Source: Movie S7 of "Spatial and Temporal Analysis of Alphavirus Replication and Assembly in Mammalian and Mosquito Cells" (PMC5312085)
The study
The authors use live-cell imaging of fluorescently tagged Sindbis virus (an enveloped, mosquito-borne alphavirus), together with electron microscopy, to compare where and when the virus replicates and assembles in mammalian (BHK) and mosquito (C6/36, Aedes albopictus) cells.

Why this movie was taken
It is part of the characterization of persistently infected mosquito cells, for comparison with acute infection. C6/36 cells were infected with Sindbis virus carrying mCherry on the envelope glycoprotein E2 and passaged serially for 30 days. Red is mCherry-E2, which marks the viral glycoprotein and particles containing it; grey is the transmitted-light (differential interference contrast) image of the cells. Single panel, 60x oil objective; the methods give 30°C for live C6/36 cells. 114 frames, about 1 s apart; the printed clock runs from 0.109 s to 1 min 54.5 s. Scale bar 10 µm.

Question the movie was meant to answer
Where is the E2 glycoprotein located in persistently infected mosquito cells, including at the cell surface and its extensions, and is there movement or release of virus during the recording?

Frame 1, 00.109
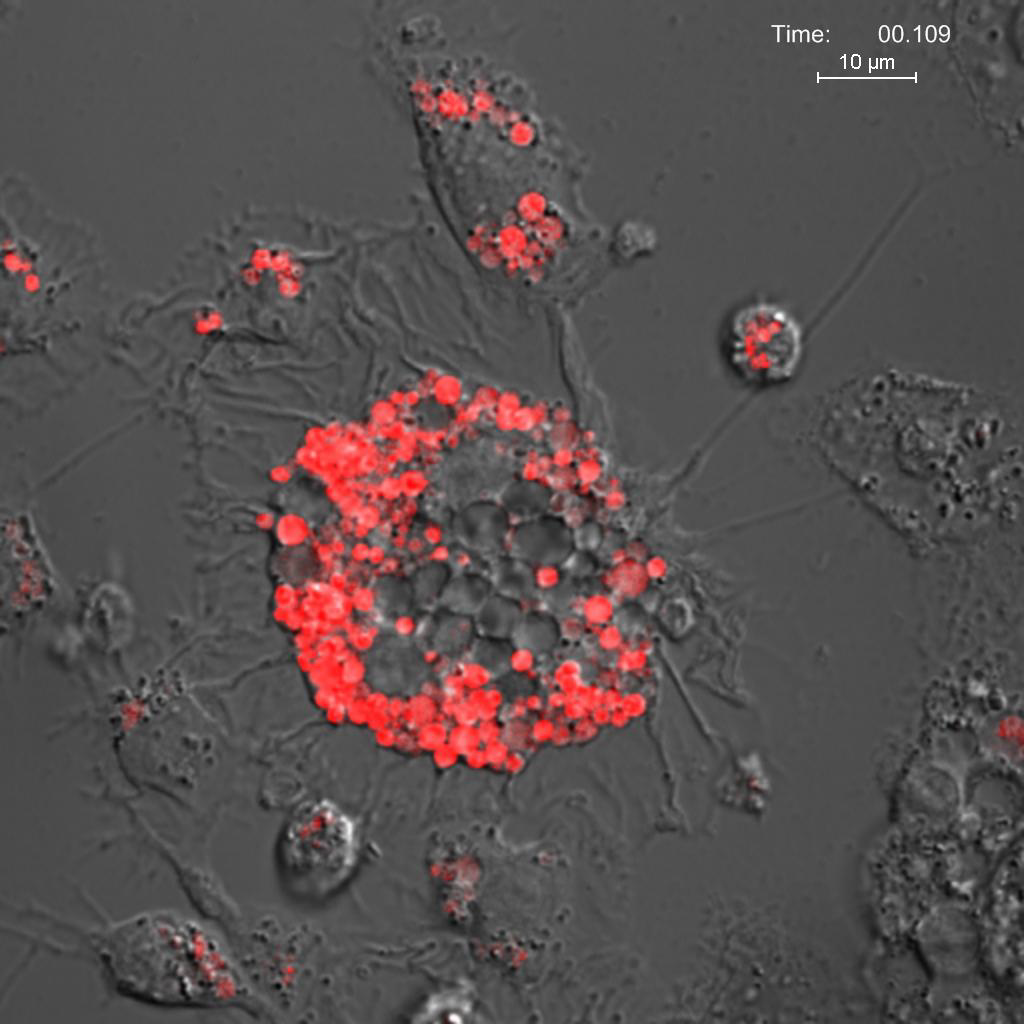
Sindbis virus has persisted through 30 days of passage in these mosquito cells, which remain attached and spread while carrying very different loads of its glycoprotein. E2 is made in the ER and matures through the Golgi. In mammalian cells, virions bud mainly at the plasma membrane; in mosquito cells, other work describes large cytopathic vacuoles that carry E2 and receive budded virions, later secreted singly (PMC8399458). mCherry-E2 can therefore report where glycoprotein is stored and whether it moves along extensions or leaves the cell.

Here, E2 is overwhelmingly in rounded internal compartments. One giant cell, about 40 µm across, is packed with them, mostly toward its periphery, while vacuoles up to 5–6 µm wide with little or no E2 crowd its interior. It may have enlarged or fused with others. Its neighbours hold only small E2 clusters, and the spread cell beyond the rounded neighbour has almost none. Another neighbour is full of large vacuoles yet holds E2 in only one corner, so vacuolation does not track E2 load.

Many E2 compartments are 1–3 µm wide and look filled, far larger than a ~70 nm virion, although the brightest are saturated, which could hide a membrane rim. They could be virus-bearing vacuoles or lysosomes retaining degradation-resistant mCherry. The thin processes carry no obvious E2 along their length, though a small body at the end of one holds a little. A single frame cannot show transport or release.

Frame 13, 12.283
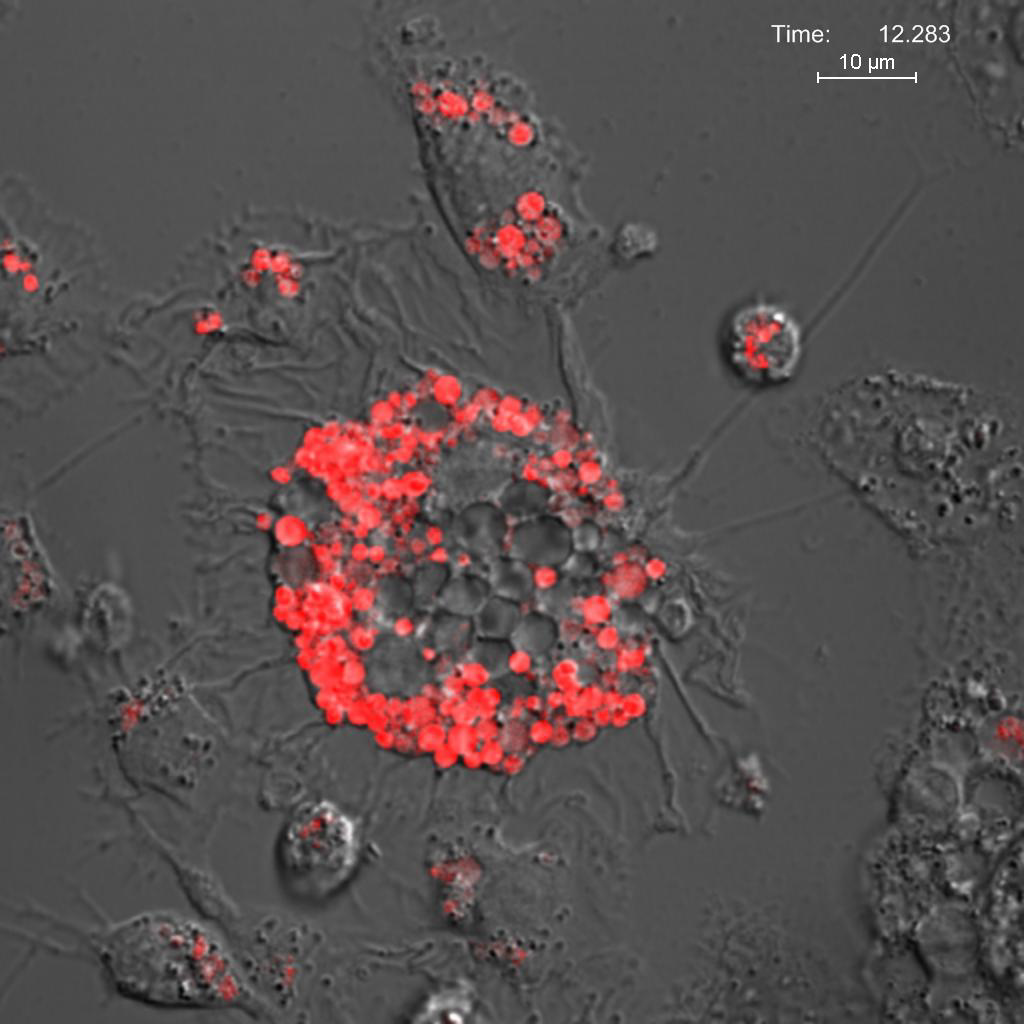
The giant cell is holding its E2 in place rather than visibly exporting it. Over 12 s, nearly every large E2 compartment keeps its neighbours and size and moves only a few tenths of a micron. In other mammalian cells, motors carry lysosomes at about 0.6 µm/s, whether 0.5 or 1.3 µm wide (PMC3908945), so sustained transport could have taken a compartment several microns. These are probably confined by crowding, or are storage or degradative bodies not engaged in transport. The margin facing the rounded neighbour shifts inward as a group by 0.1–0.2 µm, unlabelled organelles included, which suggests slight movement of the cytoplasm rather than of E2 vesicles.

The vacuoles stay separate, pressed against one another, and do not fill with E2, so there is no sign of fusion with the labelled compartments. No peripheral compartment visibly empties, although saturation would hide a modest loss, and no new E2 appears outside the cell or along its processes. The lightly loaded neighbours also keep their clusters. Single virions could still leave undetected, because their signal would be faint beside these compartments.

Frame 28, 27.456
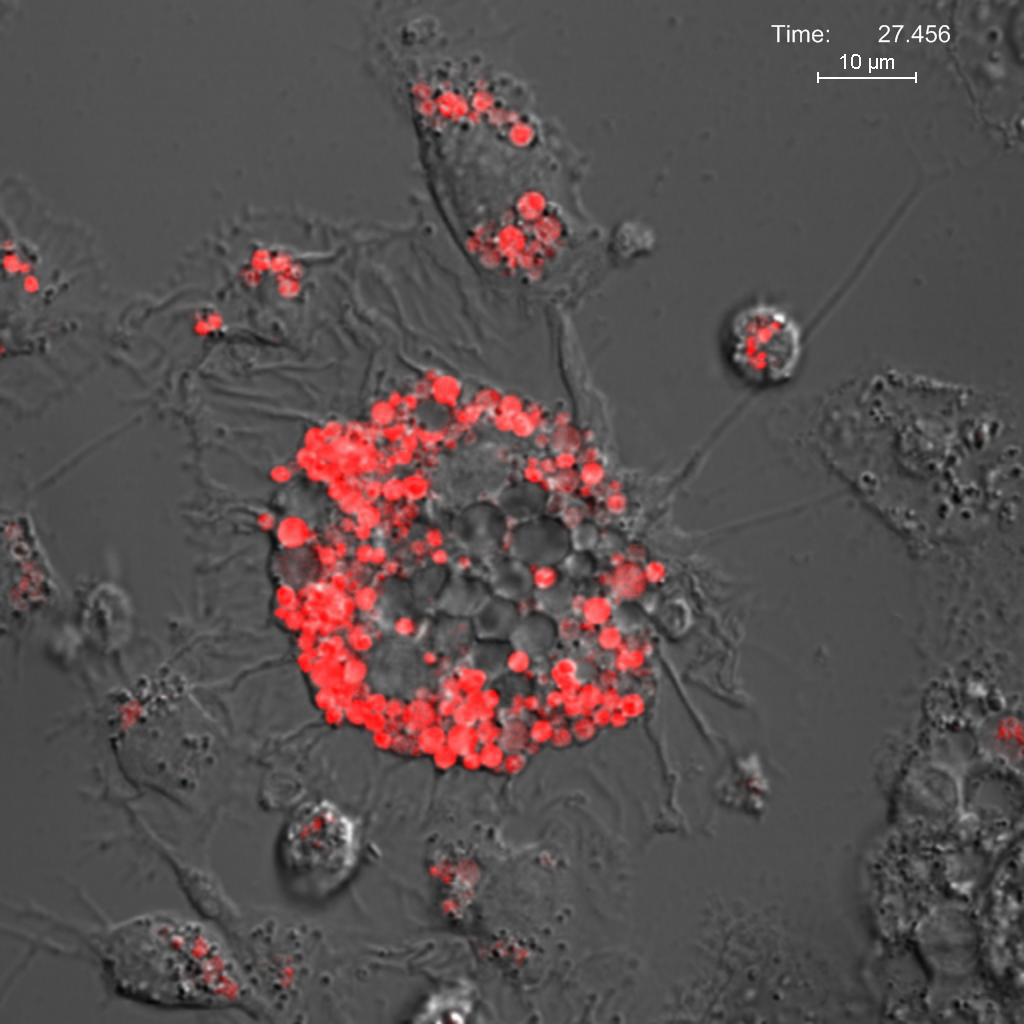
The giant cell still retains its E2 stores: over another 15 s, the large peripheral compartments keep their neighbours and move only a few tenths of a micron, with no progressive travel toward the surface. Smaller E2 bodies between the vacuoles, and the cluster in the flattened cell just beyond its lower edge, rearrange slightly. That fits local jostling, though small focus shifts could contribute.

The compartments are not simply full or empty. Several about 3–4 µm wide, spaced around the giant cell, carry weak, diffuse E2 signal beside brightly filled bodies. In the clearest of these, the signal is roughly even from centre to near the edge, so the label seems to occupy the interior rather than only the membrane. They may hold diluted or partly degraded glycoprotein, or lie against labelled material at another depth. The weak compartments at the two opposite sides of the cell change by less than about 5%, so these differences probably arose over longer times than this interval.

Processes still carry no E2 that can be followed along them, and no release is seen.

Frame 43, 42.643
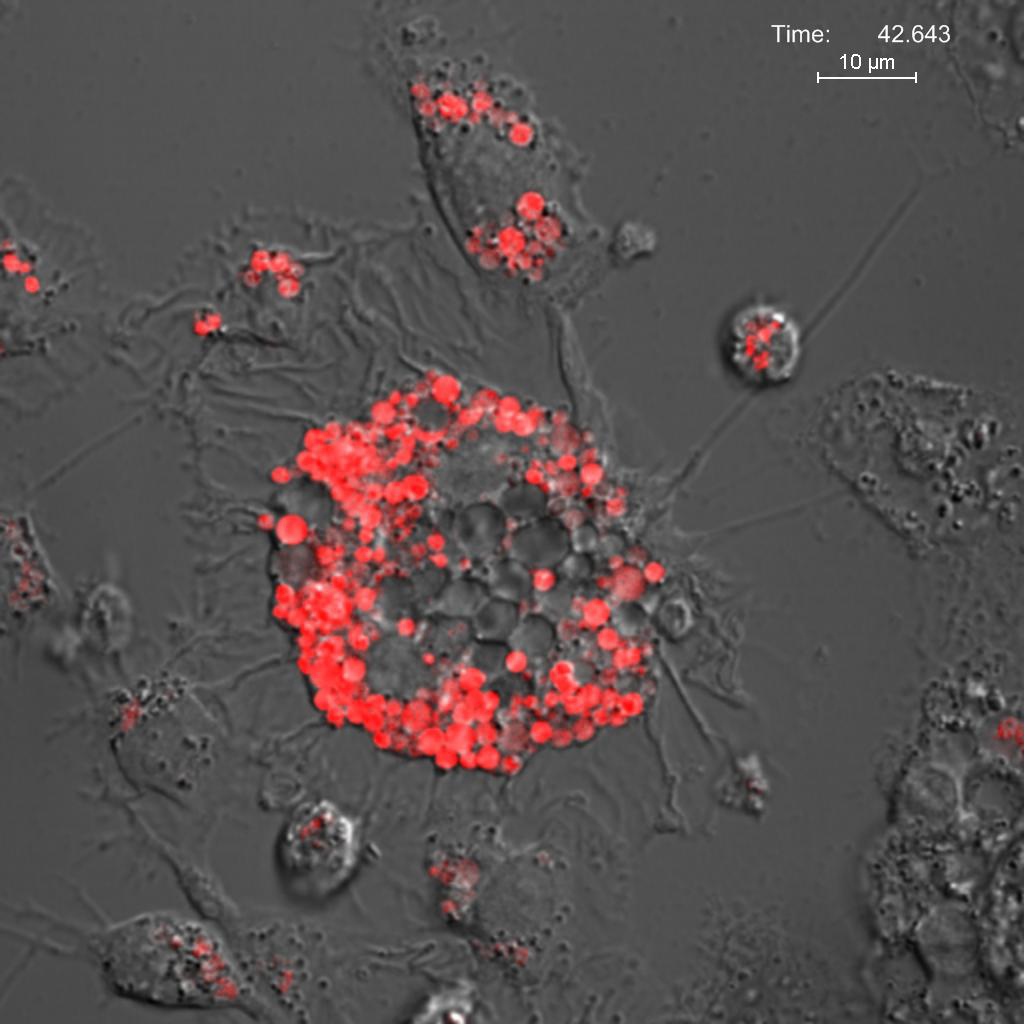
The giant cell is still storing E2 rather than visibly exporting it. Over 15 s its large compartments keep their neighbours, but those along the margin facing the rounded cell continue to ease inward, by 0.1–0.2 µm in this interval, with the unlabelled organelles beside them. Movement shared by labelled and unlabelled organelles fits slow flow or a slight shape change of this side of the cell better than motor transport of E2. The small E2 bodies in the rounded cell and in the elongated cell also rearrange slightly within their clusters, though focus changes could contribute.

Among the extensions, a process from the giant cell reaches a small body, about 4–5 µm across, that holds faint E2, unchanged in place since the start. It may be a cell fragment or a swelling at the process tip. The rounded cell lies along a long, thin process, with E2 confined to its body. In other work, persistently infected mosquito cells pass budded virions to neighbours along long extensions (PMC8399458), but neither process here shows E2 passing along it, so contact alone does not demonstrate transfer. No release is seen.

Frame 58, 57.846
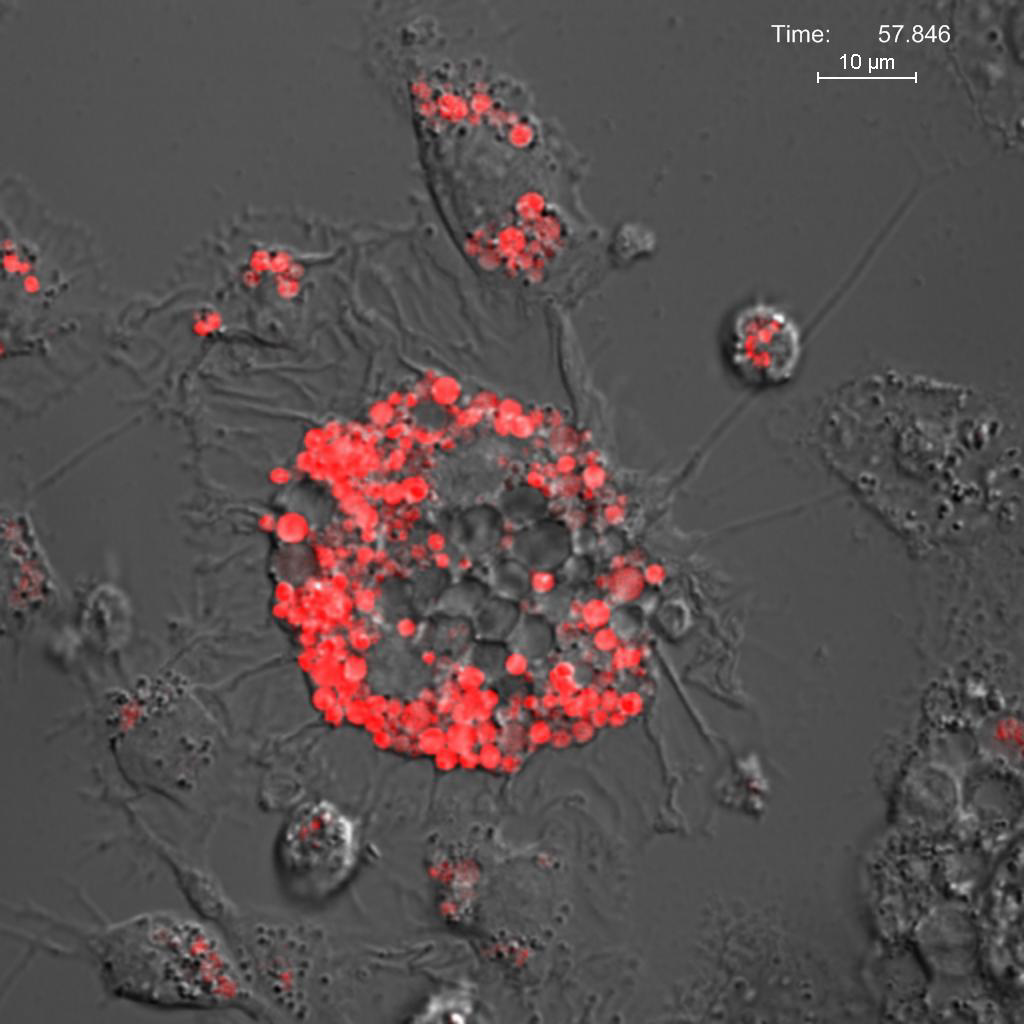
One side of the giant cell is shifting inward, carrying its E2 stores with it. In this 15 s the compartments along the margin facing the rounded neighbour, large and small, move together by about 0.25 µm, the largest step so far. Nearby unlabelled organelles move the same way and the central vacuoles follow less, while the opposite margin stays put. A local change in cell shape or slow cytoplasmic flow is probable; transport of individual E2 compartments would not move everything together. Elsewhere small bodies are only jostled.

The giant cell shows no visible export in nearly a minute, consistent with slow turnover. Weakly labelled vacuoles stay weak beside bright compartments and the large central vacuoles do not fill, so there is no visible sign of contents mixing between them. Steady signal does not exclude degradation: the brightest compartments are saturated, and mCherry resists acid quenching and can outlast the protein it was fused to in lysosomes (PMC3931630).

The neighbouring cells keep their smaller E2 clusters, and the faint E2 in the small body at the end of the giant cell's process does not advance. No transfer or release is resolved.

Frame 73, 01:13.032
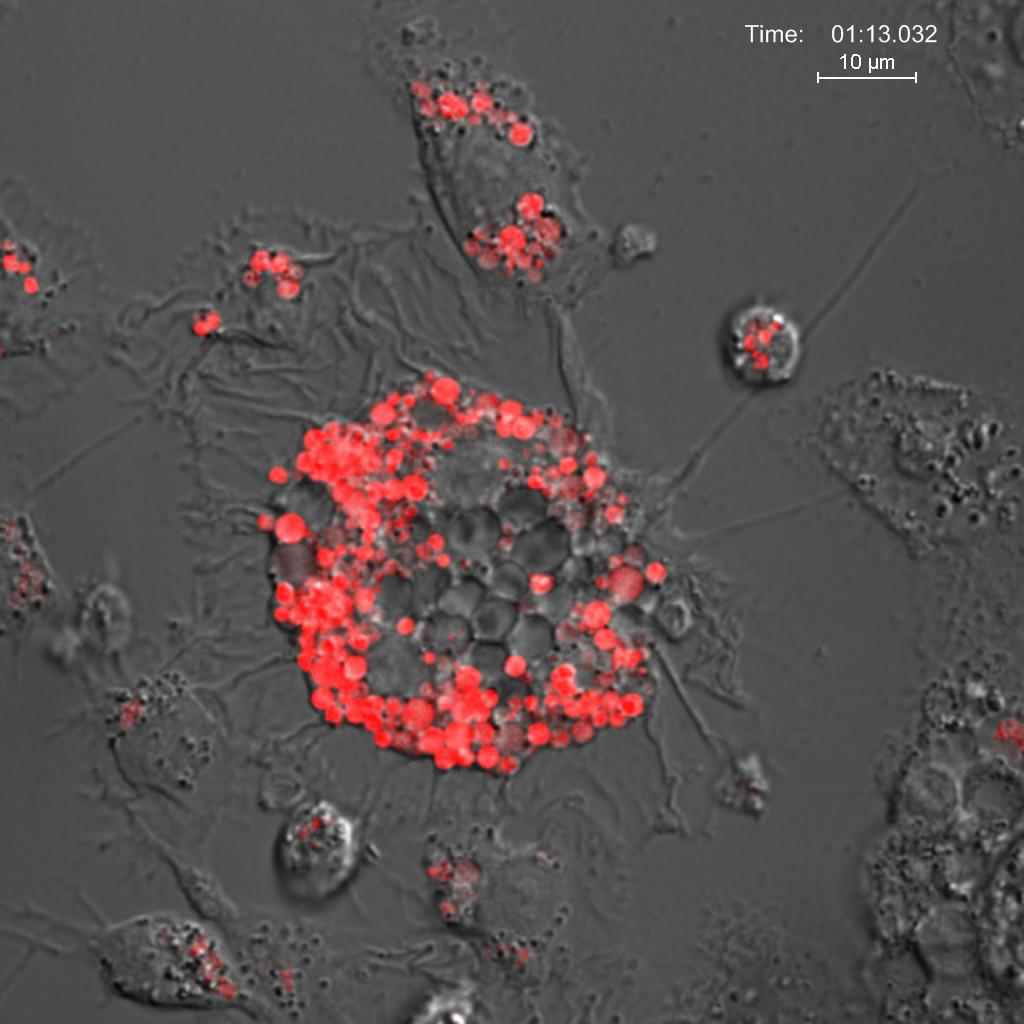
The giant cell's E2 stores remain inside it for another 15 s, but small bodies are changing depth or position around the central vacuoles. One beside the smooth region next to the vacuoles brightens by about half while creeping inward a few tenths of a micron; another, at a junction between vacuoles, dims to less than half. Opposite changes in neighbours at the same time fit bodies moving into and out of focus better than filling or release. The margin facing the rounded cell continues its slow inward shift, by about 0.15 µm.

The uneven loading of compartments is not peculiar to the giant cell. In the elongated cell, strongly and weakly labelled compartments touch within one cluster yet stay distinct, so rapid mixing of their contents is unlikely. They may differ in age, amount of virus or extent of degradation, which this label cannot separate.

E2 in the rounded cell stays within its body. A very faint E2 signal, intermittent before, is now clearer on a process or membrane fold of the lightly loaded spread cell next to the giant cell. It stays within about a micron and lies near the detection limit, so it could be a small vesicle or virus but shows no transport. No transfer or release is resolved.

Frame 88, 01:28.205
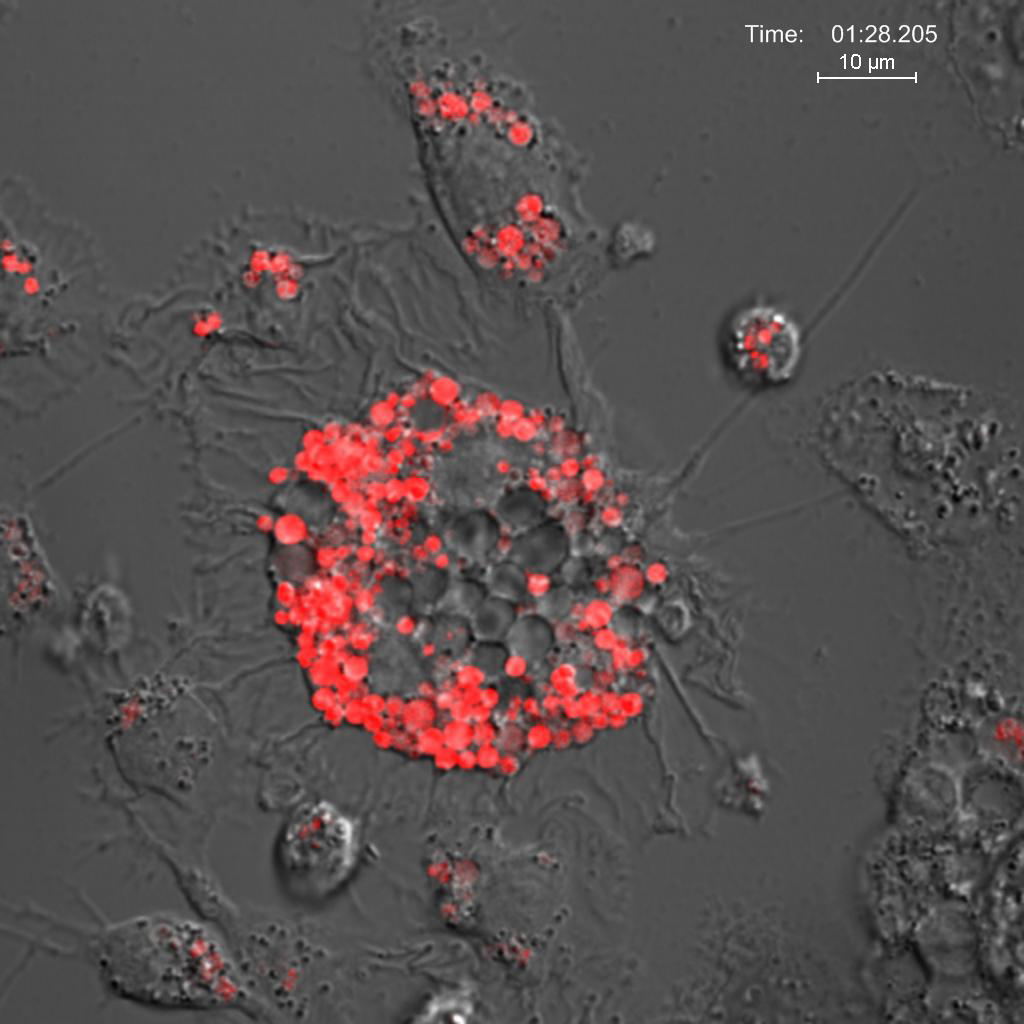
The giant cell is still retaining E2. Its densest stores keep their arrangement, while the small body beside the smooth region brightens by a further third and edges inward. Since it was already faintly present and moves as it brightens, it is more likely rising into focus than filling with new glycoprotein. It advances at only about 0.03 µm/s, far below the lysosome transport speed known from other cells, so sustained motor transport is unlikely.

Another E2 body, wedged between the central vacuoles, has lost its earlier round outline and become bluntly triangular as they press on it. That suggests a soft, deformable compartment rather than a rigid aggregate, although overlap with a small neighbour may add to the shape. Small bodies move somewhat more than large ones; in other cells, enlarged lysosomes diffuse less although motors carry them as fast (PMC3908945), so this pattern points to passive jostling.

The spread cell with almost no E2 also rearranges its unlabelled granules slightly. Small-scale organelle motion therefore does not require a heavy E2 load. The vacuoles remain separate, the faint E2 on the neighbouring cell's process stays where it was, and no compartment is seen to discharge at the surface.

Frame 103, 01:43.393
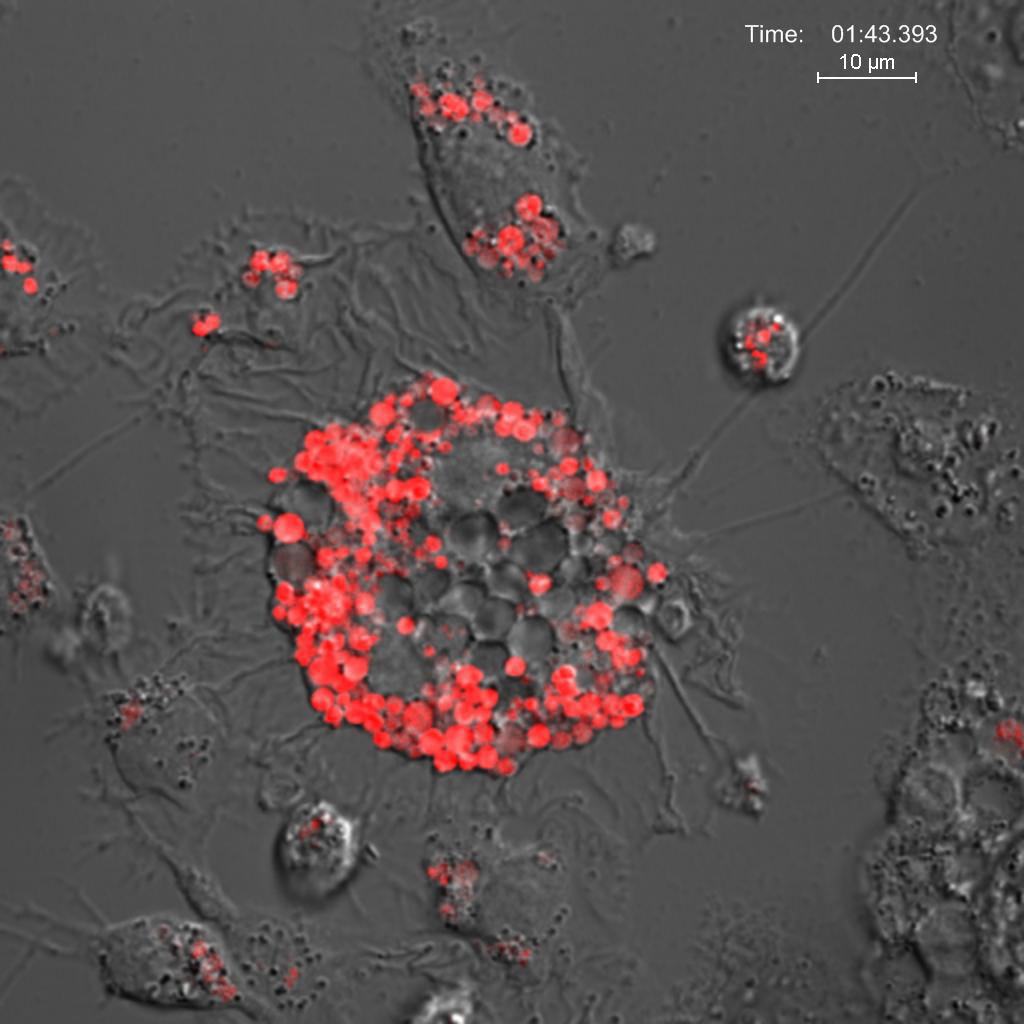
The giant cell's slow inward shift almost stops: the compartments along the margin facing the rounded neighbour move less than 0.1 µm together in this 15 s, and those of the opposite margin hold position. What motion remains is local jostling of small bodies beside the densest store and among the vacuoles. The earlier shift therefore looks like an episodic adjustment of the cell rather than a steady stream of E2.

Two smooth regions about 7–10 µm wide largely exclude E2 compartments and vacuoles. They are probably nuclei, resembling the clear area between the elongated neighbour's two clusters. The one nearer the elongated cell now has the brightened E2 body at its edge, which would have to lie above, below or in a fold of a nucleus. Two nuclei would favour cell fusion or failed division over simple enlargement, but a DNA stain is needed.

One vacuole of the central group shows faint E2 specks within its outline, as it did from the start; they may be inside it or at another depth.

The faint E2 on the neighbouring cell's process persists without travelling. No E2 is seen moving along processes or leaving a cell.

